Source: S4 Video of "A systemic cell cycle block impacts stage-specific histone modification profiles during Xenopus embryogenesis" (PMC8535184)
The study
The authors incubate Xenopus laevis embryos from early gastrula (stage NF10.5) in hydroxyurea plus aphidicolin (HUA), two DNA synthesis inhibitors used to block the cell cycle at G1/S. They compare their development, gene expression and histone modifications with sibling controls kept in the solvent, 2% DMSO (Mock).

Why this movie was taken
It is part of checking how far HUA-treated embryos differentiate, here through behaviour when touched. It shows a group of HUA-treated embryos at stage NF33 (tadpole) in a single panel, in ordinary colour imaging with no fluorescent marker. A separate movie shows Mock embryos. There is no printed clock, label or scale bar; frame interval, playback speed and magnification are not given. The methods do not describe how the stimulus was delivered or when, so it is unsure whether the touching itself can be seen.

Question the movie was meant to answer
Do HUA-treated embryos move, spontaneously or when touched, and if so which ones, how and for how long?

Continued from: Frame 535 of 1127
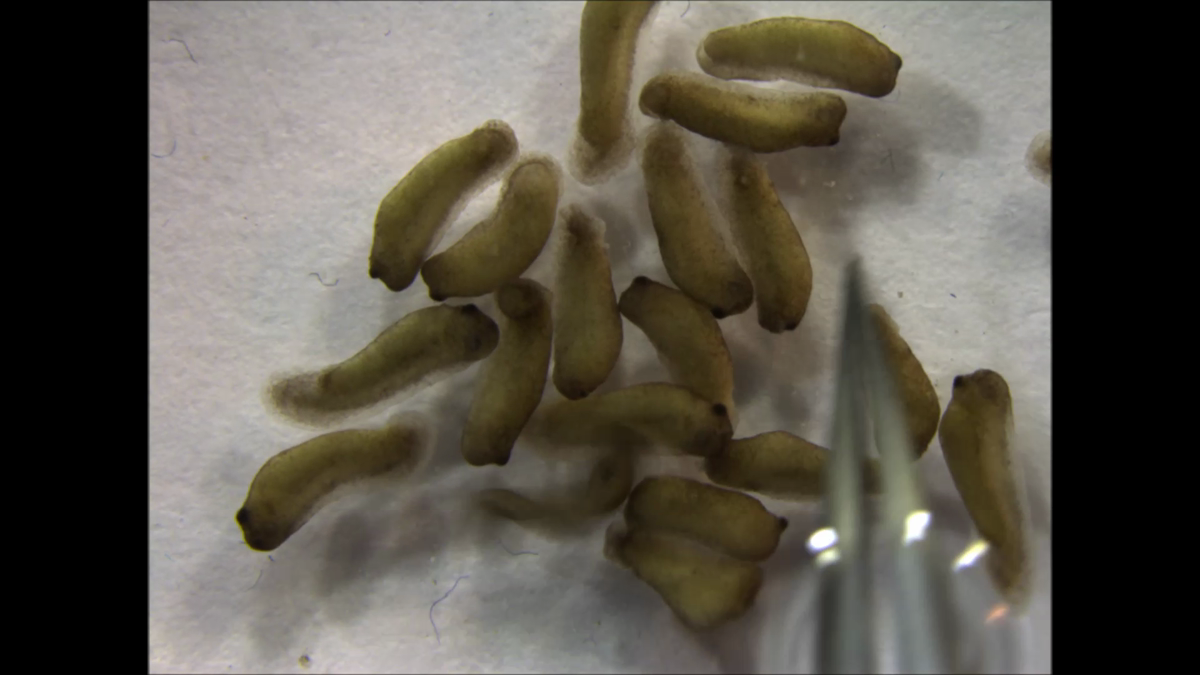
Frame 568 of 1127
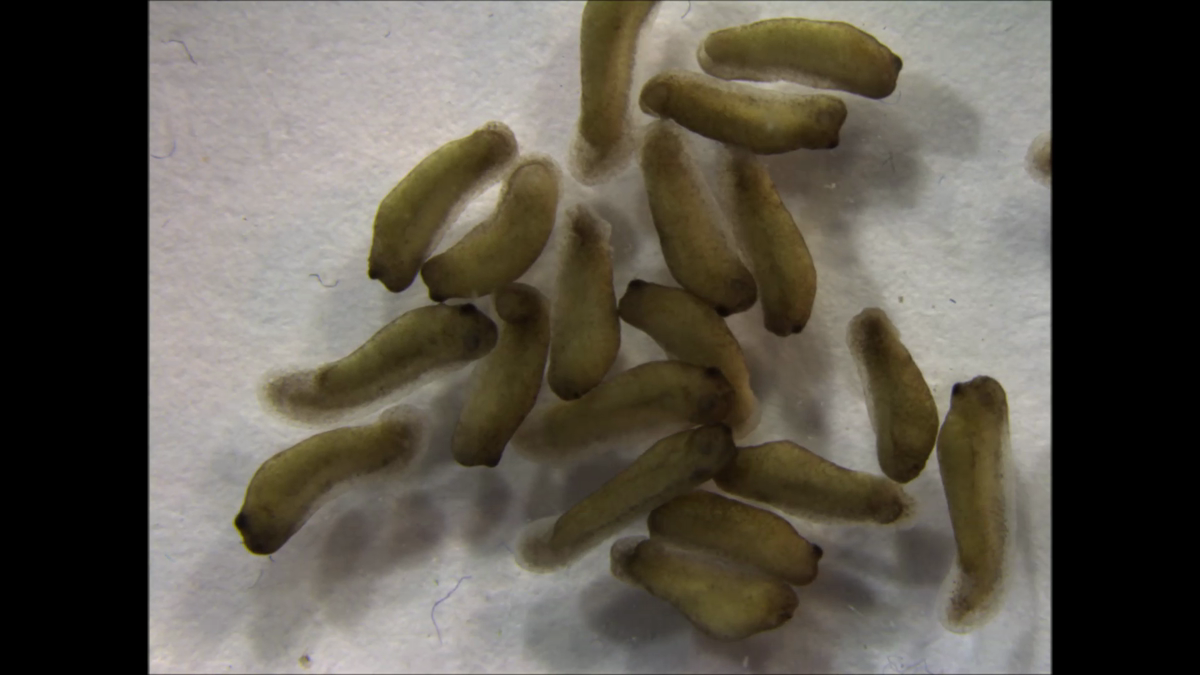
The HUA-treated embryo that was flexing at the near edge straightens, noses forward into the group and stops. Its bout is therefore brief and self-terminating: two bends, a short hovering phase and a short advance. The last curve opens quickly. The animal then stays blurred above its neighbours with only a mild, at one point slightly S-shaped, curve of the trunk, and moves about half a body length before lying straight and in focus on the dish, its head against the central neighbours. That shallow S is too faint to establish left-right alternation. Drifting down after the flexions, or ciliary gliding, could account for the final advance. As before, head contact could have triggered sensory inhibition, or simply blocked it.

The forceps pass the outlying embryos and withdraw. These shift without clear flexion, the paired embryos are nudged aside, and the embryo that was tipped end-on lies straight. None swims once released, so these movements are probably passive.

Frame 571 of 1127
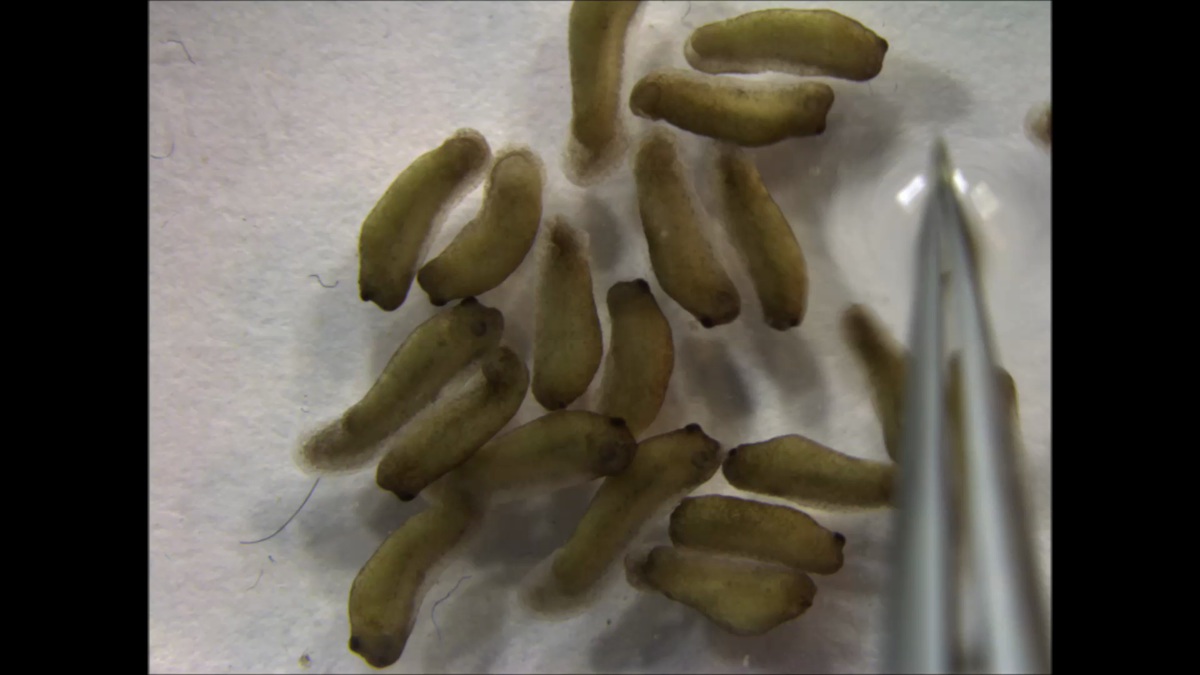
The HUA-treated embryos appear in a new arrangement, but the recording almost certainly has a gap here, so this is not a movement whose speed or cause can be read. The group is almost motionless up to the change; then many embryos and the forceps take new places at once, while the background stays fixed. Any bends or swimming in the missing stretch are unseen.

The new layout still hints at what happened. Embryos on the far side have shifted one way and those at the near side the other, and a loose fibre has moved too, as stirred water or a sweep of the forceps would leave them. One embryo at the near edge has moved about a body length sideways with its gentle curve unchanged, which fits carrying better than head-first swimming. One central embryo lies straighter and partly overlapped, which pushing or muscle relaxation could equally explain.

The recent swimmer probably lies near the centre with its head against neighbours, but its identity is not certain across the gap. The forceps now cover the outlying embryos, hiding any response there, so touch sensitivity is not tested.

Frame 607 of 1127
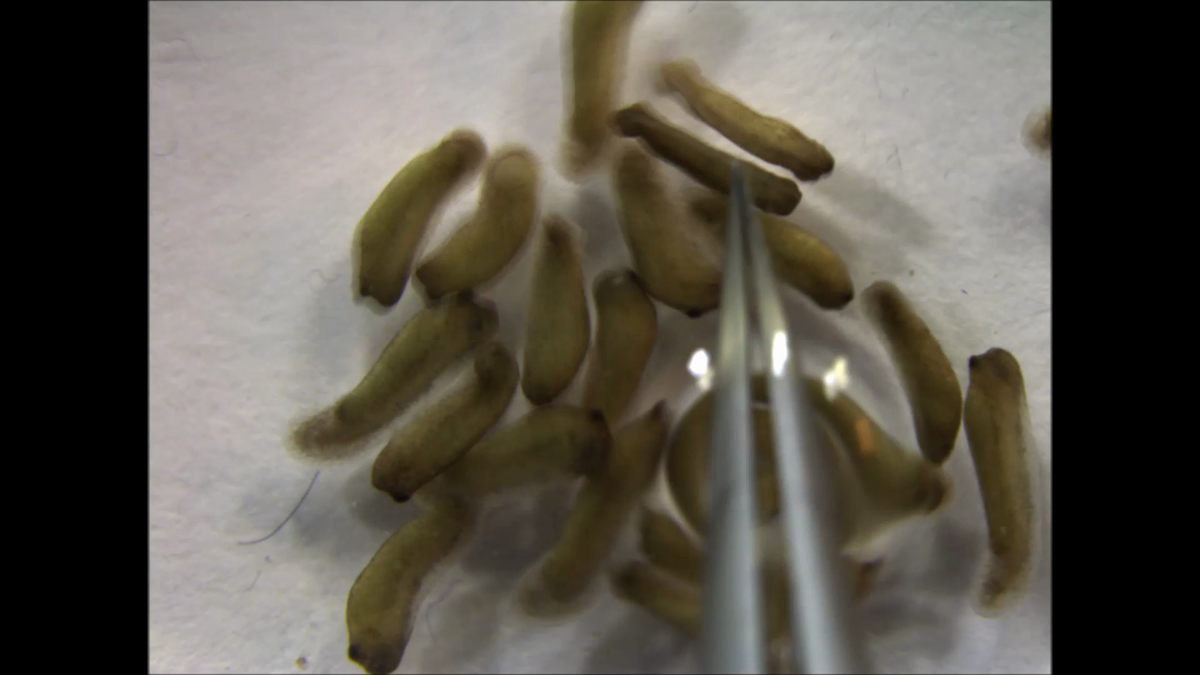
The two upper HUA-treated embryos are rolled and swept round together once the forceps reach them, with no sign that either swims off. They lie quietly on their sides while the tips hover over them and then come against the nearer one's flank. Both then blur along with the moving forceps, and end up parallel, oblique to their old axis and much narrower, so we now see them from above or below. A shared turn timed to the forceps favours dragging over two independent muscle responses. Still, touch could have fired Rohon-Beard neurons, and swimming *Xenopus* tadpoles normally roll upright, so a brief contraction within the blur remains possible. The farther embryo's slightly wavy outline is too faint to count as a bend.

The nearby central embryo pivots the same way, keeping its shape, probably pushed. The outlying embryos, now uncovered, lie nearly straight and only slightly displaced, so no sustained response followed the forceps' pass. The rounded outlines under the forceps are surface refraction, not coiling. The rest of the group stays quiet.

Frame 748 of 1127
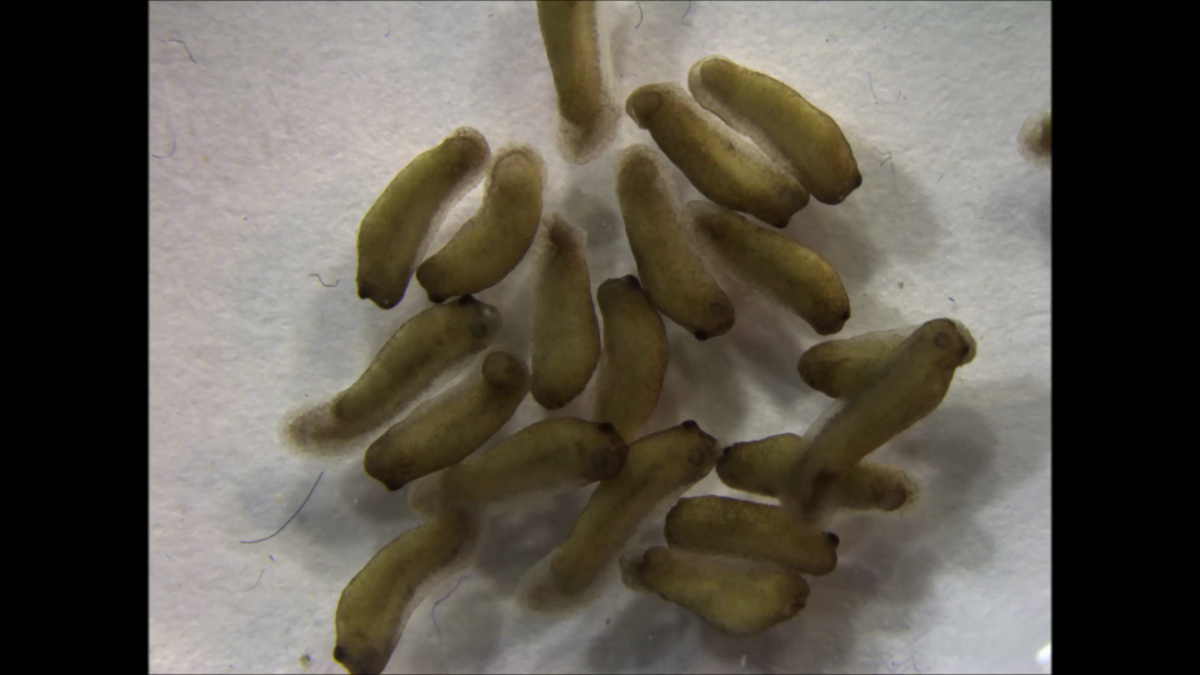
Touch evokes strong flexions in two HUA-treated embryos, the clearest sensorimotor responses so far. The embryo partly outside the field, which flexed earlier when its tail was touched, lies still while the tips work beside its hidden head end. Its trunk then arches into a deep C and straightens within a few frames, so this animal has responded twice. Head skin would signal through trigeminal neurons and trunk skin through Rohon-Beard neurons; the contact itself is out of view.

Later the forceps reach the rear flank of the outer outlying embryo, one of the original swimmers. It coils tightly, opens into a C with its tail thrown back, and swings forward over its companion before coming to rest nearly straight. Its bending continues after the tips withdraw, so dragging cannot explain it; sensory input driving trunk muscle can. By the current frame it lies still across its neighbours, its blurred end raised rather than beating. The companion kept its shape as it was turned, probably pushed.

The two upper embryos have rolled back onto their sides without swimming, supporting passive dragging. The rest of the group barely shifts.

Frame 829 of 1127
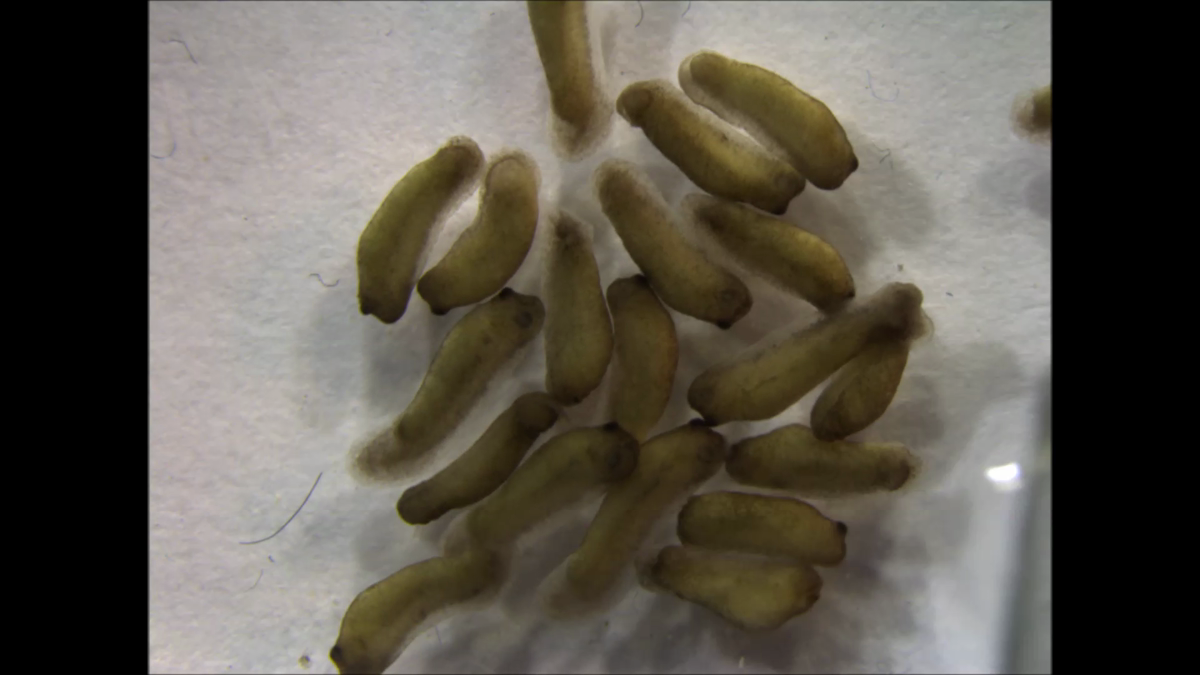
The outer outlying HUA-treated embryo answers a second touch, this time at its head, with a bout of body bending strong enough to turn it round. It first keeps its pose. The tips then reach its head end; it coils almost into a ring, uncoils into a bent, S-like shape and advances head-first into the group until its head meets a neighbour and it stops. The forceps have already moved off while it is still bending, so muscle drives this movement, probably through trigeminal input from head skin. The same animal responded to touch farther back, so both sensory regions probably reach its motor circuit. Its companion, uncovered as it turns, keeps its shape; the two now form a V with overlapping outer ends and then barely move, so the bout is brief. Stopping head-on would again suit inhibition, blockage or a bout ending itself.

Across the group, the tips lie over or against one embryo's flank and near another's cement gland with no visible bend. Two embryos are then swept inward, and one rolls to a narrow view, only as the forceps move through, so this is probably passive. Neither swims once released, so motor output is uneven.

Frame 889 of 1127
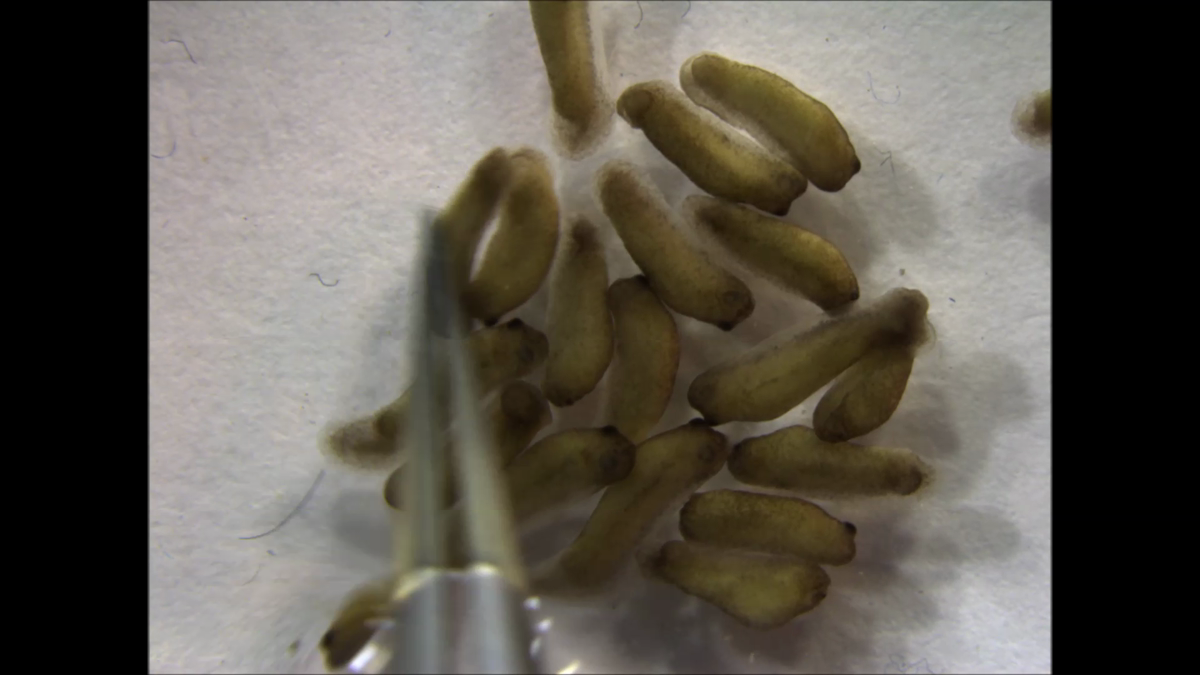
The outer of two HUA-treated embryos lying side by side at the group's edge gives no visible bend when the forceps reach its flank, one of the more convincing touches without a response. It holds its pose as the tips settle beside it, then is pressed inward against its companion. Both slide together until their finned tails meet, keeping their gentle curves. This tracks the advancing tips, so it is probably pushing; Rohon-Beard input may be missing, too weakly excited, or not passed to muscle. The forceps hide part of the touched trunk, so a small flexion could be missed.

The embryo next to the companion's head turns as that head moves against it, probably levered round. Before the forceps arrive, the embryo that had been tipped onto its edge slowly rolls back to its broad side, and its neighbour's tail eases outward beside it. Neither bends, so settling under gravity with a nudge to the neighbour fits better than muscle; epidermal cilia could contribute.

The V-shaped pair remains still, so the bout that formed it has not restarted.

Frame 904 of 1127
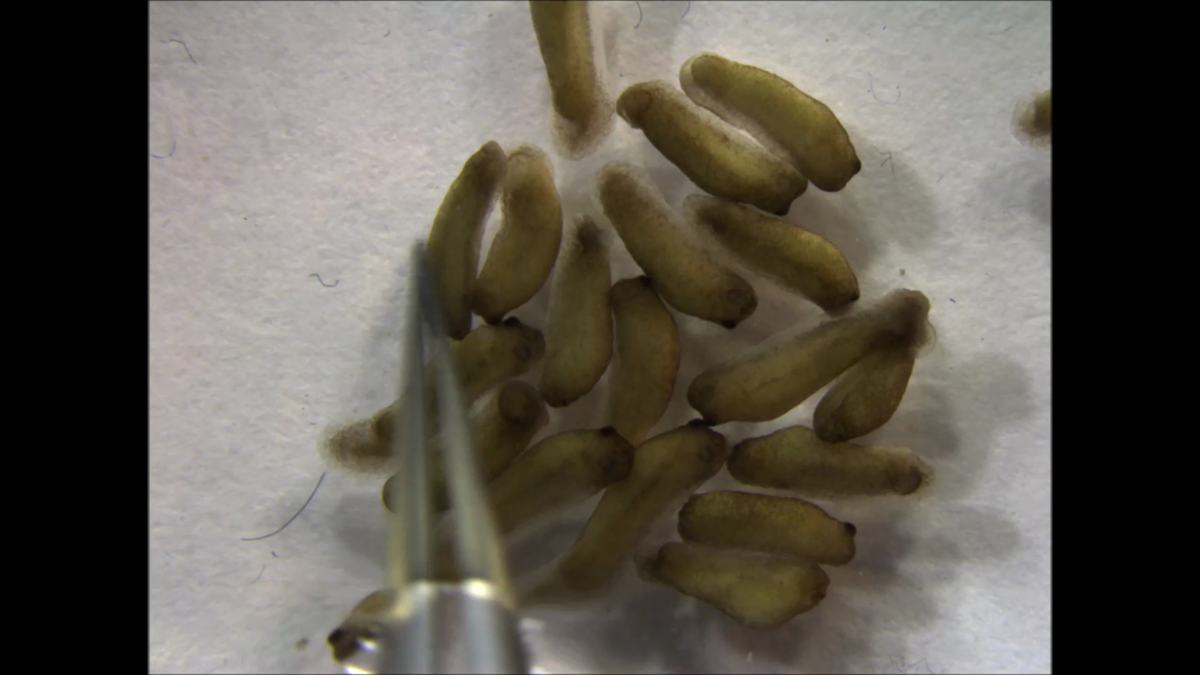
The outer HUA-treated embryo of the side-by-side pair still produces no flexion or swimming, even as the forceps work along it from flank to head. The tips leave its flank, slide down over its head end, cross beside the flank of the embryo lying below, then swing out and return to the first animal's side. Once uncovered, its trunk is nearly straight, so the earlier touch left no sustained bend. It changes little until the tips come back, when its head end edges slightly toward its companion, probably from the push.

In normal tadpoles, head skin is supplied by trigeminal rather than Rohon-Beard neurons, and touching either region can start swimming. Silence at both sites would fit a fault shared by the two pathways, in central drive or muscle, but light or missed contact is equally possible.

The partly hidden embryo at the near edge seems to shift as the forceps shaft moves over it, mostly because of surface refraction. The rest of the group stays still.

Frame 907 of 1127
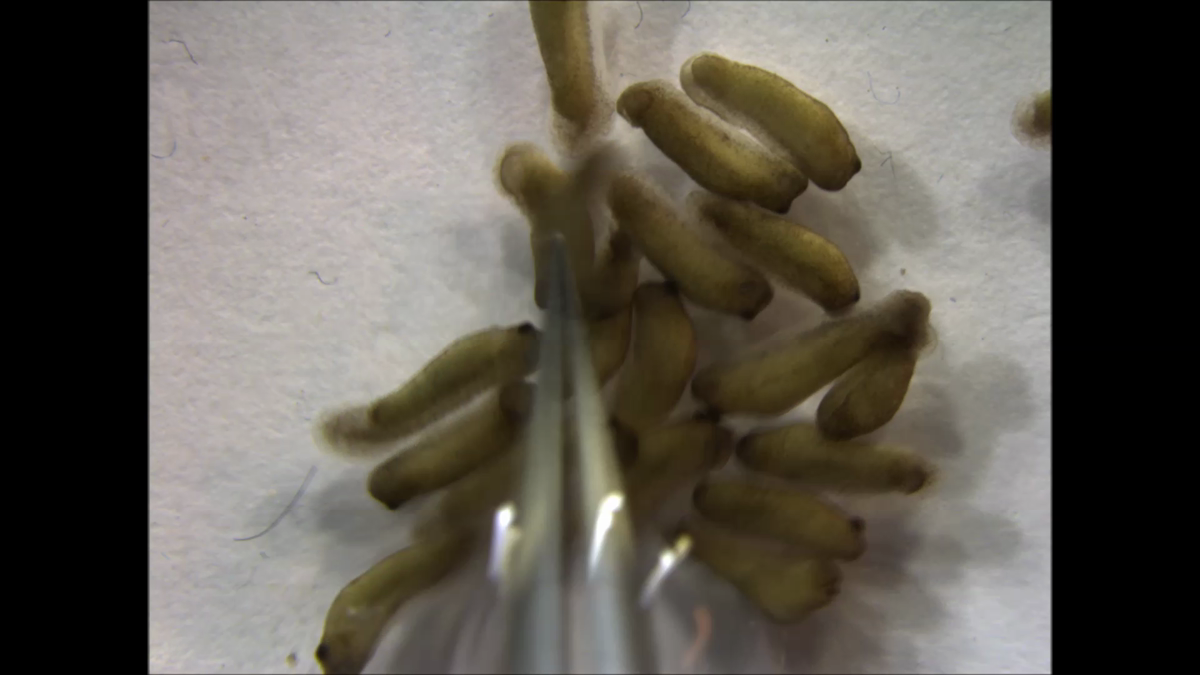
The outer HUA-treated embryo of the pair, silent under the earlier touches, may now be flexing as the forceps sweep inward. The sweep carries it across its companion, so their tails, which had lain together, splay into a Y. Its blurred body is curved, with the head end turned up on the side away from the tips. A contraction triggered through Rohon-Beard neurons could do this, since the tips do not hold the head end; but the fast shove could also wrap the body round its neighbours, and one blurred frame cannot decide.

The companion, recognisable by its broad pale tail, is pivoted with little bending, so its movement is probably passive. Central neighbours shift the same way, and embryos on the group's far side move a little less, while the two upper ones stay still. A displacement that follows the forceps and fades with distance fits contact and displaced water better than many separate reflexes.

The embryos just uncovered by the forceps lie gently curved and nearly in place, with no sign of swimming.

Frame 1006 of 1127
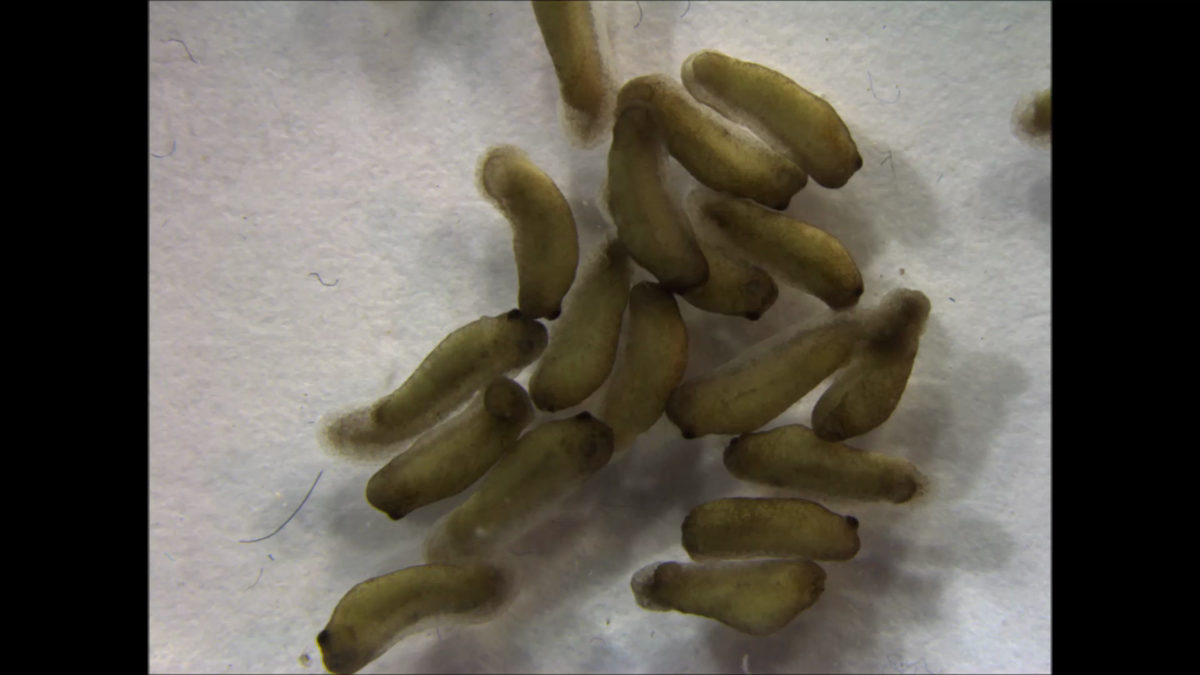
One HUA-treated embryo swims away after the forceps reach its head, the strongest touch-evoked swimming in these animals. It lies still with its head among the central neighbours until the tips close beside it. Its tail then swings, its body arches to one side, and a little later it curls the other way, so trunk muscle on both sides acts in turn, the first good support for left-right alternation. It lifts off the dish and, with the forceps backing out, crosses the group head-first and leaves the field. Trigeminal input from head skin probably engaged the hindbrain and spinal swim circuit. It is probably the animal that flexed earlier at the near edge, so it need not add to the responders.

As its head meets the long embryo of the V-shaped pair, itself an earlier swimmer, that embryo flexes briefly and falls back into place, so a bump from a sibling may also work as a touch. Others it passes over stay still. Two embryos at the near edge do not flex when the tips reach one's cement gland and the other's flank.

The outer embryo of the splayed pair starts the interval in a C and opens within a few frames after the tips leave it. A brief contraction is plausible, though recoil after the shove would look alike.

